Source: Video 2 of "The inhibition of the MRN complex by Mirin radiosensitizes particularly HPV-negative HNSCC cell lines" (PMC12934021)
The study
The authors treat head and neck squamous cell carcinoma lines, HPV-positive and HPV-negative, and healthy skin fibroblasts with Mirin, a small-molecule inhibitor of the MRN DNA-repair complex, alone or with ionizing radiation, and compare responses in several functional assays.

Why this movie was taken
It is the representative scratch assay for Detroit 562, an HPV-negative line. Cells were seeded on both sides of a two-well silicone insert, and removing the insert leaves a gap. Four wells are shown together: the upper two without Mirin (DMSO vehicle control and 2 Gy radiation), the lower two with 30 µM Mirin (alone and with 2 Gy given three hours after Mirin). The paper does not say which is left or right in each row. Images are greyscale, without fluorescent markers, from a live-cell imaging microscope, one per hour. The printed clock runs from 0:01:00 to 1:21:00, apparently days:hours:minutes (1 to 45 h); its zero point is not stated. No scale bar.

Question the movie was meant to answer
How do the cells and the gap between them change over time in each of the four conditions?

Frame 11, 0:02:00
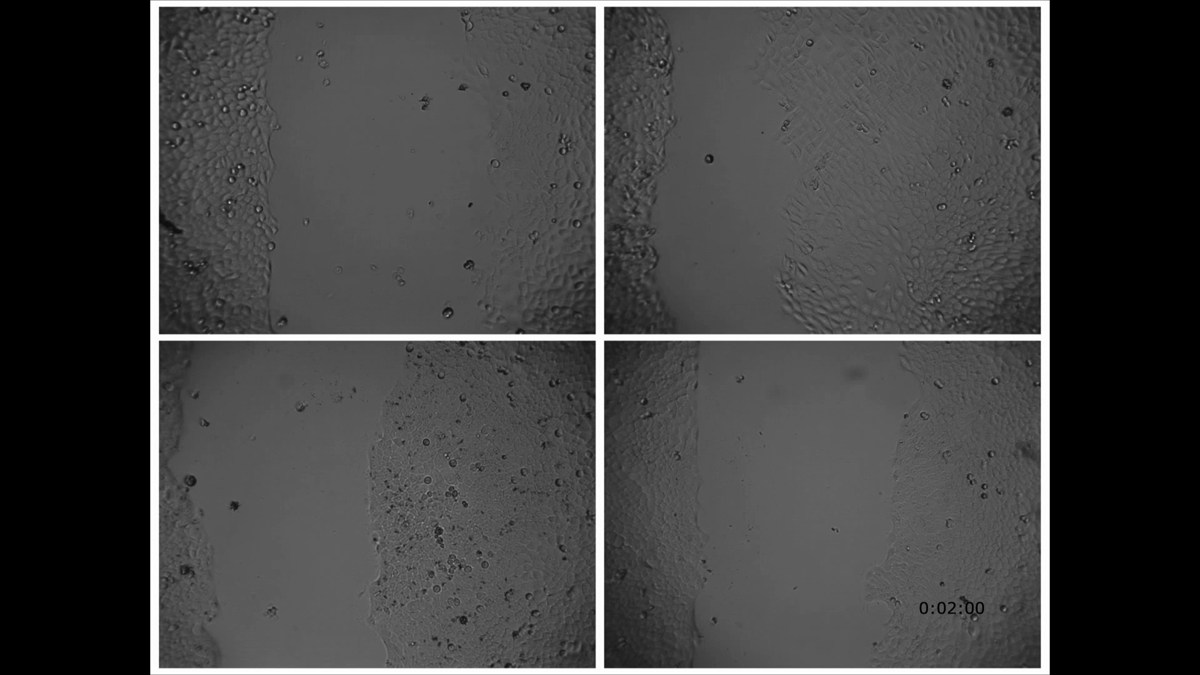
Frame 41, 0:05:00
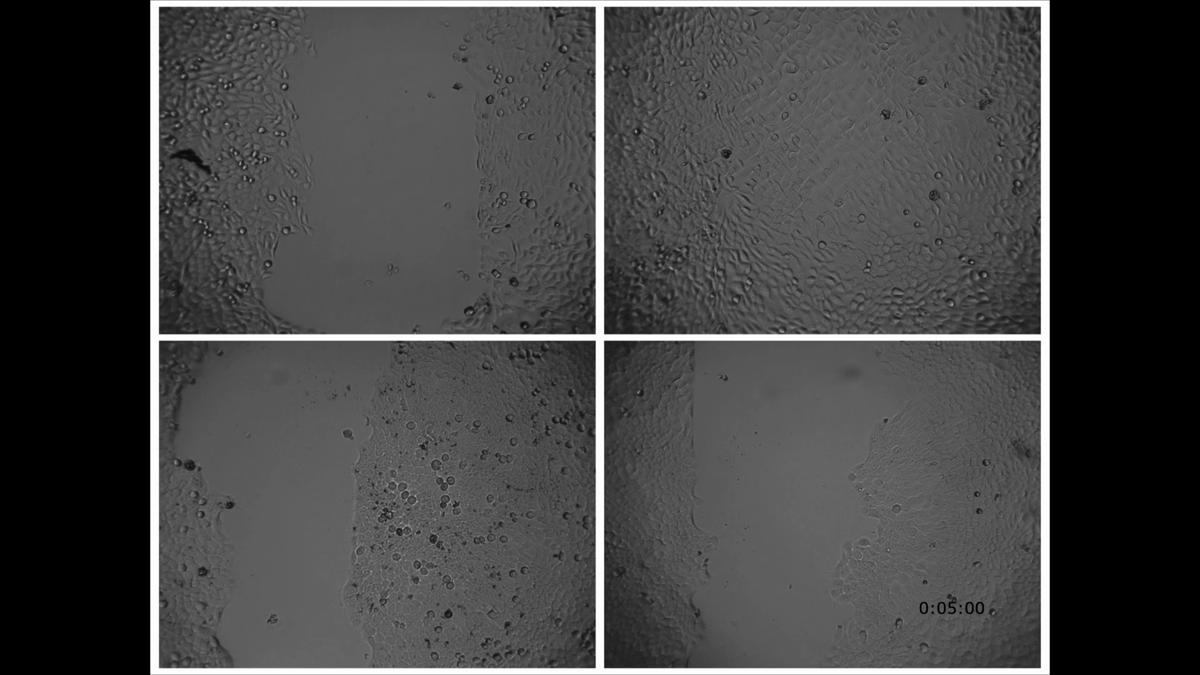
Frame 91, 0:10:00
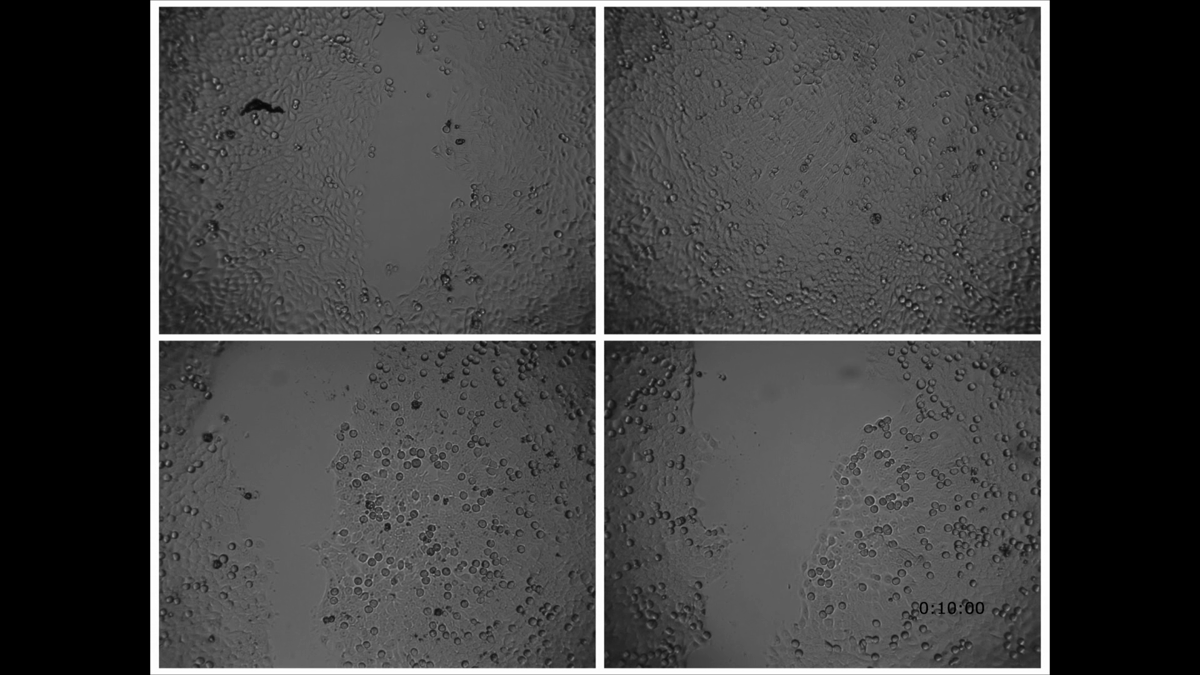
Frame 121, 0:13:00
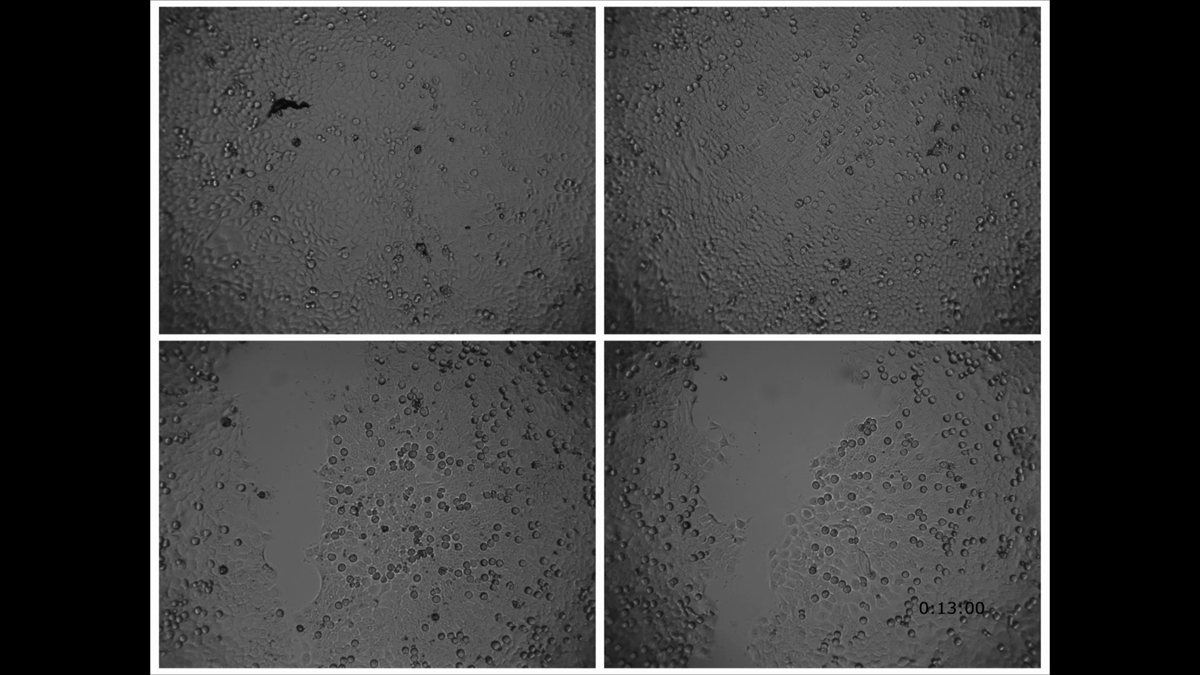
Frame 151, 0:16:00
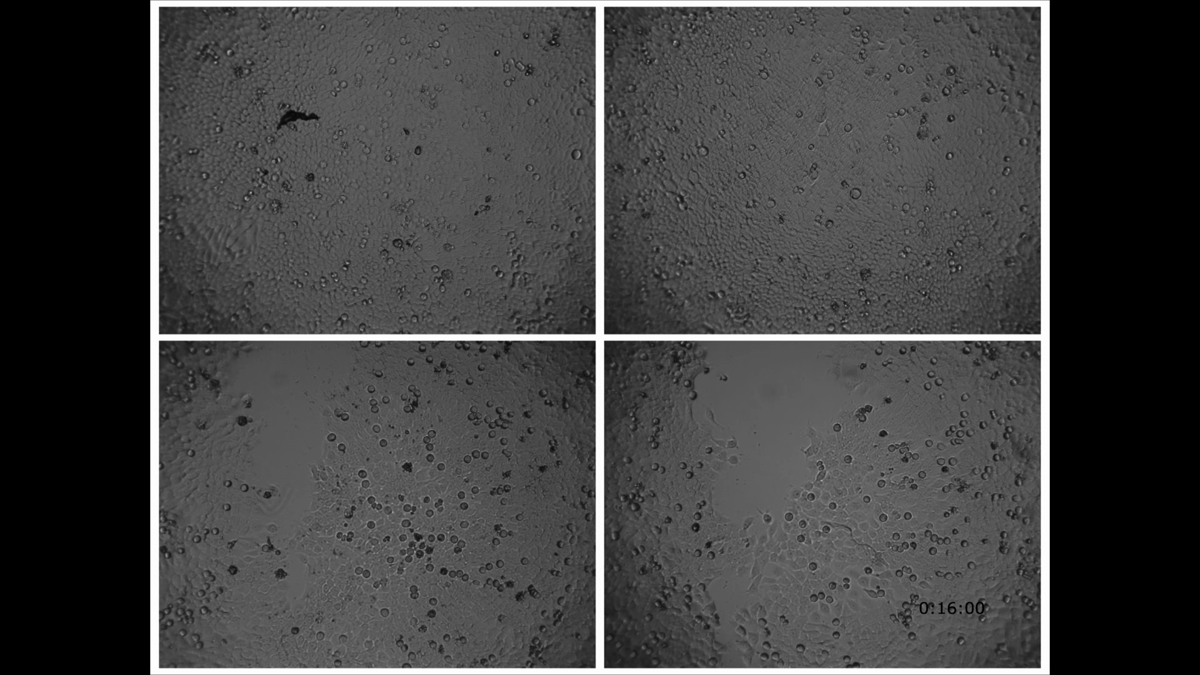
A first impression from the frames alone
A broad wave of rounding that builds, peaks, then partly reverses before most death appears. Smooth, similar-sized round cells accumulate from about 6 h, peak near 11-12 h, then thin out by about 16 h while flat angular cells reappear between them. Most dark ragged bodies come later. This order does not fit simple immediate toxicity. It fits a delayed mitotic cohort that exits by division or slippage, with some cells dying afterwards. The rise and fall are seen; mitotic delay is inference, because there is no DNA or cell-cycle marker and detachment could remove some cells.

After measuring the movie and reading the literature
Mirin-treated cells round up in a passing wave
In 2 of 2 wells given the DNA-repair inhibitor Mirin, and 0 of 1 DMSO control well, detected round cells climb to a peak of 134 and 97 about 14-15 hours after the drug and fall to 67 and 64 within four to five hours, while most dark dead-looking bodies appear later; some round cells are seen to divide and some to die, but the fate of most could not be read.

What could not be tested comes first: there is no DNA marker, images are hourly, and there is one well per condition. Mitosis, delay and mechanism are therefore inferences.

The wave itself is real. The supplement names the wells and sets clock zero just after irradiation, about three hours after drug. Detected round cells in Mirin alone go from about 10 to 134 at 11 h and to 67 at 16 h; in Mirin plus radiation from about 4 to 97 at 12 h and to 64 at 16 h. DMSO shows none. The detector undercounts, but the wave is plain by eye. Dark ragged bodies number 37 and 28 at 11 h and reach about 140 and 100 much later. The reversal is partial: round cells never return to baseline.

Round cells persist longer with Mirin: for tracks starting at 13-20 h, 89 of 241 and 69 of 263 last three or more images, against 25 of 213 in DMSO and 15 of 248 with radiation alone. Some of these late cells may be dying rather than mitotic. Of 60 track endings viewed, about 9 look like division followed by flattening, 7 turn dark, 7 vanish without an intermediate and about 37 cannot be read. So division and death both occur, but their shares are unknown and detachment is not excluded. Slippage, named by the first reader, is not shown.

The best reading is that most of these cells are in a mitosis that lasts longer than normal. Whether they were first held in G2 is less certain: round counts at 1-4 h are very low with Mirin plus radiation, but with Mirin alone they overlap radiation alone. Radiation alone gives a dip and a smaller rebound at 7-8 h, which suggests that the count follows mitosis, and also shows that a rise is not unique to Mirin. Radiation is not needed for the wave.

The paper does not describe it. It plots raised G2/M and death at endpoints, and G2/M arrest by Mirin is known. Only the time course is new. The other videos cannot test it: one is sparse, with rounding but no clear fall, the other is fibroblasts.

A warning for users: Fig. 5A, labelled Cal33, shows the same wells as this video, labelled Detroit 562. The text says that Detroit 562 formed no proper layer, which fits Video 1. Labels are probably swapped and these cells are probably Cal33. Faster imaging with a chromatin reporter, or phospho-H3 at 4, 8, 11 and 16 h, would decide.

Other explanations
(1) Longer mitosis at the usual entry rate, no prior G2 hold: fits the rise and the long tracks; the fall needs adaptation, loss of drug or fewer entries. About 40%, equal to the G2-release version.
(2) Non-mitotic rounding or adhesion loss: for, many cells stay round and some die round. Against, division-like exits and re-spreading, flat neighbours keep migrating. About 15% for most cells.
(3) Detachment as main cause of the fall: about 7/60 vanish without an intermediate and 37/60 are unreadable, so it is not excluded; about 20%.
(4) Conversion to dark bodies as main cause of the fall: 20% of LL and 5% of LR tracks within 2 h; dark counts rise by 9 and 6 from 11 to 16 h while round counts fall by 67 and 27. About 10%.
(5) Radiation: not needed, since Mirin alone shows the wave; IR alone gives only a smaller early rise.
(6) Focus, drift or detector artefact: LL/LR drift under 2 px per hour from hour 4 except 3 px once and the wave is plain by eye. Under 3%.
(7) Medium change or insert removal synchronising cells: common to all four wells, so cannot alone explain it.

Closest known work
Nearest opened: PMC10341502 (passages): Mirin causes G2/M arrest and apoptosis in BRCA2-deficient ovarian and HeLa cells, by flow at fixed times. Same direction; no live cohort, no rise-and-fall. What is left as new is only the time course: rounding that peaks, half reverses and precedes most dark bodies.
PMC12934021 (opened): source; endpoint G2/M and death; quotes Dupre 2008 (not opened) for G2 arrest at 50-100 uM.
PMC8924007 (opened passages): Mirin blocks mitotic entry in Xenopus extract with stalled replication only; relevant to delayed entry, different system.
PMC8073980 (opened passages): Mirin plus a CHK1 inhibitor causes premature, aberrant mitosis and caspase death; Mirin alone had minimal effect on survival.
PMC6117286 (opened passages): Mirin-induced damage and p53-dependent death in MYCN neuroblastoma; no mitotic wave found.
PMC9497199 (abstract in search only): CtIP depletion delays anaphase; partner protein, not Mirin.
A role of MRN-CtIP in metaphase alignment (Rozier, 2013) is recalled from memory, not found or checked.

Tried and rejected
A simple disc template missed most cells and marked empty gap. Patch clustering mixed round, dark and background classes. A bare radial-symmetry detector counted background texture, worst in the control; rim contrast and darkness cut-offs were added. Control residence before 13 h was rejected because of fast movement. Fate percentages were not taken from a check because about 37 of 60 strips are ambiguous. Three- or four-way divisions were looked for; the one cluster followed included neighbouring round cells.
Went against the reading: IR alone also shows a smaller rise (8 to 60); an early LL bump (43 at 5 h, 30 at 6 h); incomplete reversal and late LR rise; no clear fall in Video 1; Mirin-alone early counts overlap those of IR alone.

